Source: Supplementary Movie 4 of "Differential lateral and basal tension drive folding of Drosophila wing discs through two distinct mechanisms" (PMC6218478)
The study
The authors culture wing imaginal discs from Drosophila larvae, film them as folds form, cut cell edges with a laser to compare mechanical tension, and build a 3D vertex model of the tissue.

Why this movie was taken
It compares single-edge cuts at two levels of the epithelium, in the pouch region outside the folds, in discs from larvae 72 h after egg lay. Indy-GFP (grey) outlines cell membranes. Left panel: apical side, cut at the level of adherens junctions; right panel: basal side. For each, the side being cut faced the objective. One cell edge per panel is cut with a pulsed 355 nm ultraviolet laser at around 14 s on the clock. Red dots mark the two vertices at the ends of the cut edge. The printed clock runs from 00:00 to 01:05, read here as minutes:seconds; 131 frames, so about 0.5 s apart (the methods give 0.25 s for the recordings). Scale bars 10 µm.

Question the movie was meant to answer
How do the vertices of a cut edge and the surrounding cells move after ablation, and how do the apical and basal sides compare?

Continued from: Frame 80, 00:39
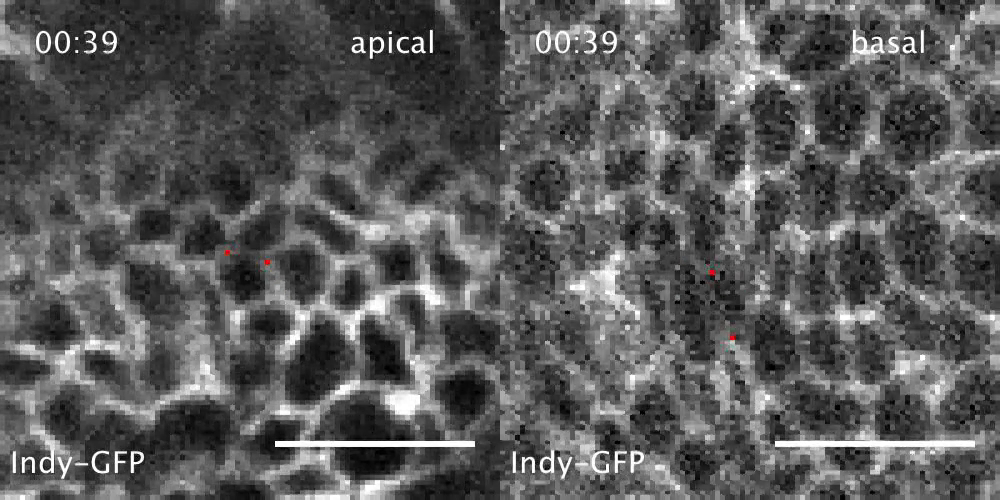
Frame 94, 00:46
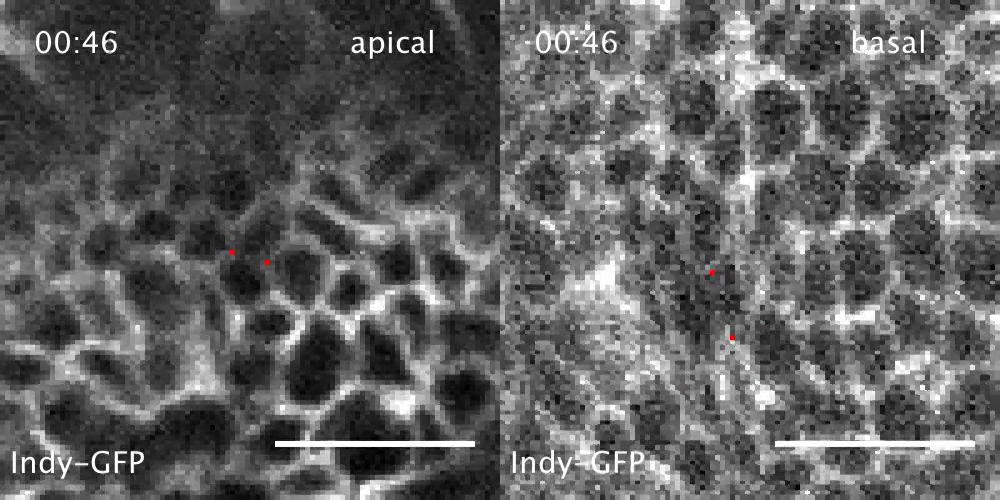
The basal side stays in its post-cut force balance, now about 32 s after ablation, while the apical cells around the cut continue to draw slowly together. Apical neighbours at the two ends of the edge have each moved about 0.2 µm toward the cut since ablation, and those on one flank about 0.3 µm, as outlines beside the cut soften while distant ones stay sharp. Contraction around the damaged cells would do this, but so would the damaged patch sinking below the focal plane of a curved sheet. The apical opening seen at 39 s does not last: the same vertex steps back between about 40 and 42 s, returning the gap from 2.1 to 1.8 µm, where it stays apart from half a second at 44 s. Such repeated brief steps make slow apical recoil unlikely.

The basal vertices remain 3.4 µm apart throughout. The area between them stays dark, with only a faint Indy-GFP band along the cut. The early basal recoil has thus held for nearly 30 s without elastic return, probably because neighbouring cells and their matrix attachments now carry the load. Repair is not visible in this plane, though cytoskeletal changes would not be reported by this membrane marker.

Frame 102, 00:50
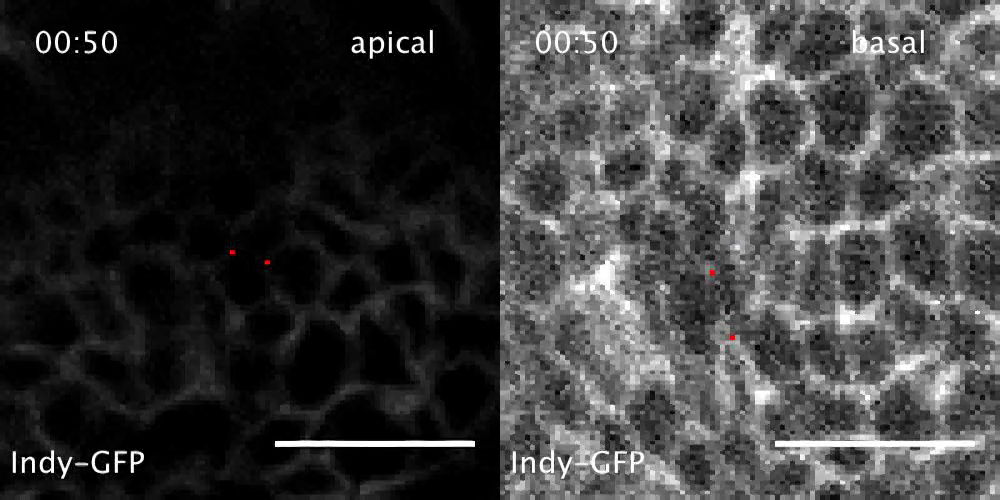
The basal side keeps its post-cut force balance, now about 36 s after ablation, and the apical cells around the cut change only slightly. The vertices do not move at all over these four seconds, staying about 1.8 µm apart apically and 3.4 µm basally, and neighbouring cells keep their contacts. Apical neighbours creep a further 0.05 µm or so toward the cut, continuing the slow inward shift, and the outlines there remain soft. The basal gap still lacks a clear membrane, even when the surrounding outlines sharpen, so neither elastic return nor closure is visible there.

Apical Indy-GFP drops across the whole field in the last half-second, in membranes and interiors alike, while every recognisable cell keeps its shape and position. Cells could not lose or remove a membrane protein everywhere so quickly, and a focus shift would probably have changed the outlines, so illumination, detection or display scaling is the likely cause. The drop therefore says nothing about apical tension or cell damage, but while it lasts the faint band between the flanking apical cells cannot be judged.

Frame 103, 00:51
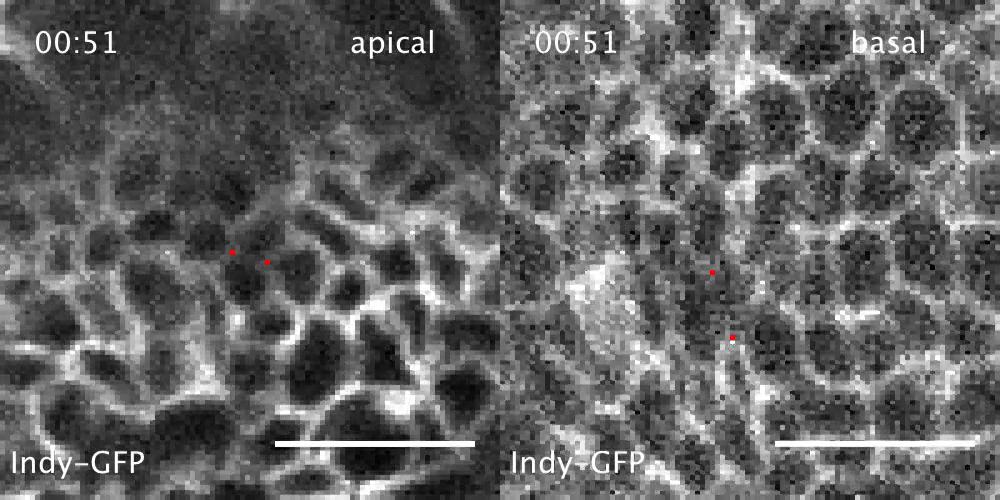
Both sides of the epithelium remain in their post-cut force balance, about 37 s after ablation. Apical Indy-GFP returns to its former level within half a second, and the same cells reappear with the same outlines and neighbours. Such a complete recovery supports the earlier reading that illumination, detection or display scaling dipped, since cells could not restore membrane protein everywhere so quickly.

The apical vertices are still about 1.8 µm apart, so no recoil was hidden by the dip. Between them, signal is only slightly above that of the flanking cell interiors and much weaker than along well-focused edges nearby. The earlier faint band is therefore poor evidence for an intact or resealed membrane, and a partial cut, bleaching or weak focus all remain possible.

Basally, the gap stays at 3.4 µm without a continuous membrane, and its neighbours neither crowd in nor retract, so the early recoil is still being held.

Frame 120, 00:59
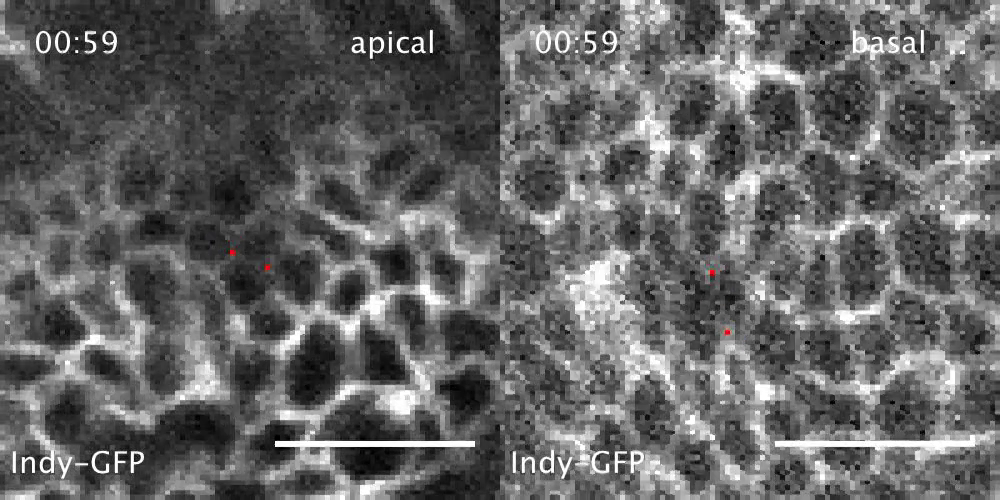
The basal side shows the first inward movement since its recoil. One vertex steps sideways by about 0.25 µm at about 55 s and inward by about the same at about 56 s, then holds to 59 s, narrowing the gap from about 3.4 to 3.1 µm. Its partner stays put, and the gap is still wider than the 2.6 µm before the cut. Cells beyond the moving vertex shift about 0.1 µm the same way, so the tissue at that end is probably moving too. Slow relaxation, renewed actomyosin pull or drift could do this. Only a faint Indy-GFP band crosses the dark area, so closure is not established.

Apically, cells keep drawing toward the cut: neighbours on one flank and at one end have now moved about 0.4 to 0.5 µm since ablation, and the cells beside the cut are losing their outlines. One vertex steps sideways and back, then moves again and stays displaced by 59 s, in the direction the flank cells are moving, so it may be carried with them. The length changes only from 1.8 to 1.9 µm, no sign of late recoil. Contraction around damaged cells or their sinking below the focal plane could explain the inward shift.

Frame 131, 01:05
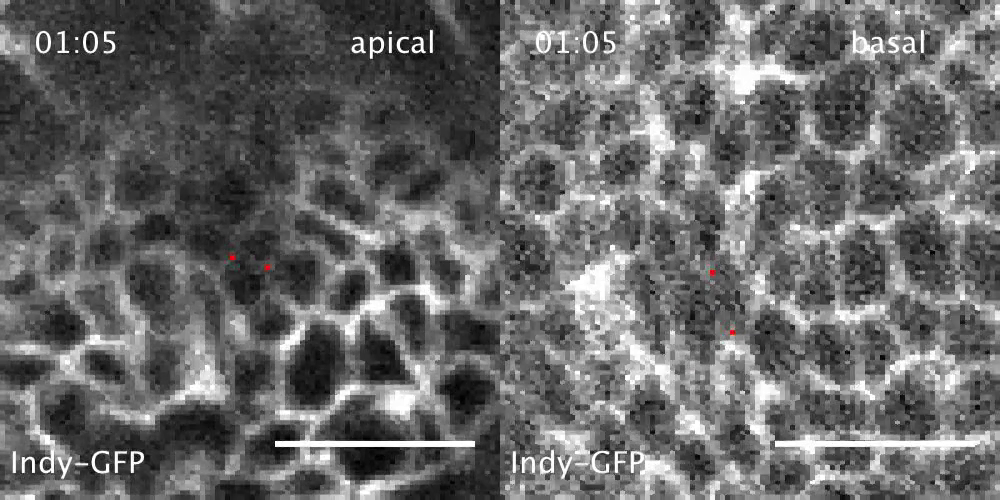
The recording ends about 51 s after ablation with the basal edge still open and the apical cells drawn slightly toward their cut. The basal vertex that had moved inward steps back sideways at about 60 s, leaving a gap of about 3.2 µm. This undoes part of the narrowing reported at 59 s. The rest, about 0.2 µm below the plateau, could be slight relaxation, drift or placement error. No clear membrane crosses the gap, only a faint Indy-GFP band.

Apically, the vertex displaced by 59 s stays there, and its partner steps the same way at about 62 to 63 s. The pair has therefore moved across the edge along with the cells on one flank, and the length is again about 1.8 µm. Apical cells nearest the cut have lost their sharp outlines while distant ones keep theirs, so local contraction and sinking out of focus both remain possible.

The basal edge and the cells beyond its ends recoiled quickly and kept a net vertex opening of roughly 0.5 µm, while the apical edge and its neighbours show no recoil. This fits greater basal tension, but lower basal drag or an incomplete apical cut could contribute, and one cut per side cannot separate them.

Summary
The wing disc pouch is a sheet of tall cells whose apical junctions and basal surfaces are held in place by opposing forces. Cutting one edge removes its contribution, so its vertices should part if it carried tension. From 0 to 13 s both networks were balanced: the apical edge wavered between 1.6 and 1.8 µm and the basal edge mostly stayed near 2.6 µm, dipping briefly to 2.4 µm. After the cut at about 14 s, the basal vertices jumped to 3.2 µm by 15 s and reached 3.4 µm by 17 s, as Indy-GFP was lost between them. Basal cells beyond the vertices moved outward in the same half second, and those at one end crept on to about 0.7 µm by 38 s. The gap then largely held, so neighbouring cells, and probably their matrix attachments, took up the load; it ended at about 3.2 µm at 65 s. The apical edge faded after its cut, but its vertices reached 2.1 µm only briefly and its neighbours did not recoil. From about 32 s, apical cells slowly drew toward the cut while outlines there blurred.

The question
The movie gives a clear contrast for one pair of cuts. Basal vertices separated quickly, from 2.6 µm at 13 s to 3.2 µm at 15 s, then plateaued near 3.4 µm (28 and 46 s) and stood about 0.5 µm wider than before the cut at 65 s. The surrounding basal tissue stretched along the cut line, by roughly 10% within 5 µm of it, and at first narrowed slightly across it. Apical vertices showed no lasting recoil beyond placement noise, and apical neighbours moved no more than about 0.1 µm in the first seconds. Cells around both cuts kept their contacts. The contrast fits higher basal edge tension in this region. However, drag may differ between sides, the apical edge may not have been fully severed, and there is one cut per side. Half of a second between images and 0.25 µm steps in vertex position also limit any initial speed estimate.

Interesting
Basal recoil was uneven: by 28 s one vertex had moved about 0.56 µm and the other about 0.25 µm. The tissue followed: just after the cut, cells beyond the first vertex moved more than 0.2 µm even 10 µm away, but beyond the other the movement vanished by 5 µm. Local anchorage or neighbouring tension may differ. I am fairly confident in the asymmetry, but not in its cause. Repeat cuts while imaging integrin and myosin, or after mild collagenase treatment, would test this.

Apical cells drew toward the cut late, by up to about 0.5 µm at 65 s, while outlines there blurred and those farther away stayed clear. Wound contraction could pull them in, or the damaged patch could sink below the focal plane; I am confident in the shift but not the cause. Fast z-stacks with a myosin marker, and mock-irradiated controls, could separate these.

The basal gap stayed open for about 50 s without clear repair. A faint Indy-GFP band lay along the cut from about 25 s, which may be bleached, out-of-focus or returning membrane. I am confident about the lack of visible closure, but Indy-GFP does not report cytoskeletal repair. Longer z-stacks with F-actin and myosin markers would show it.

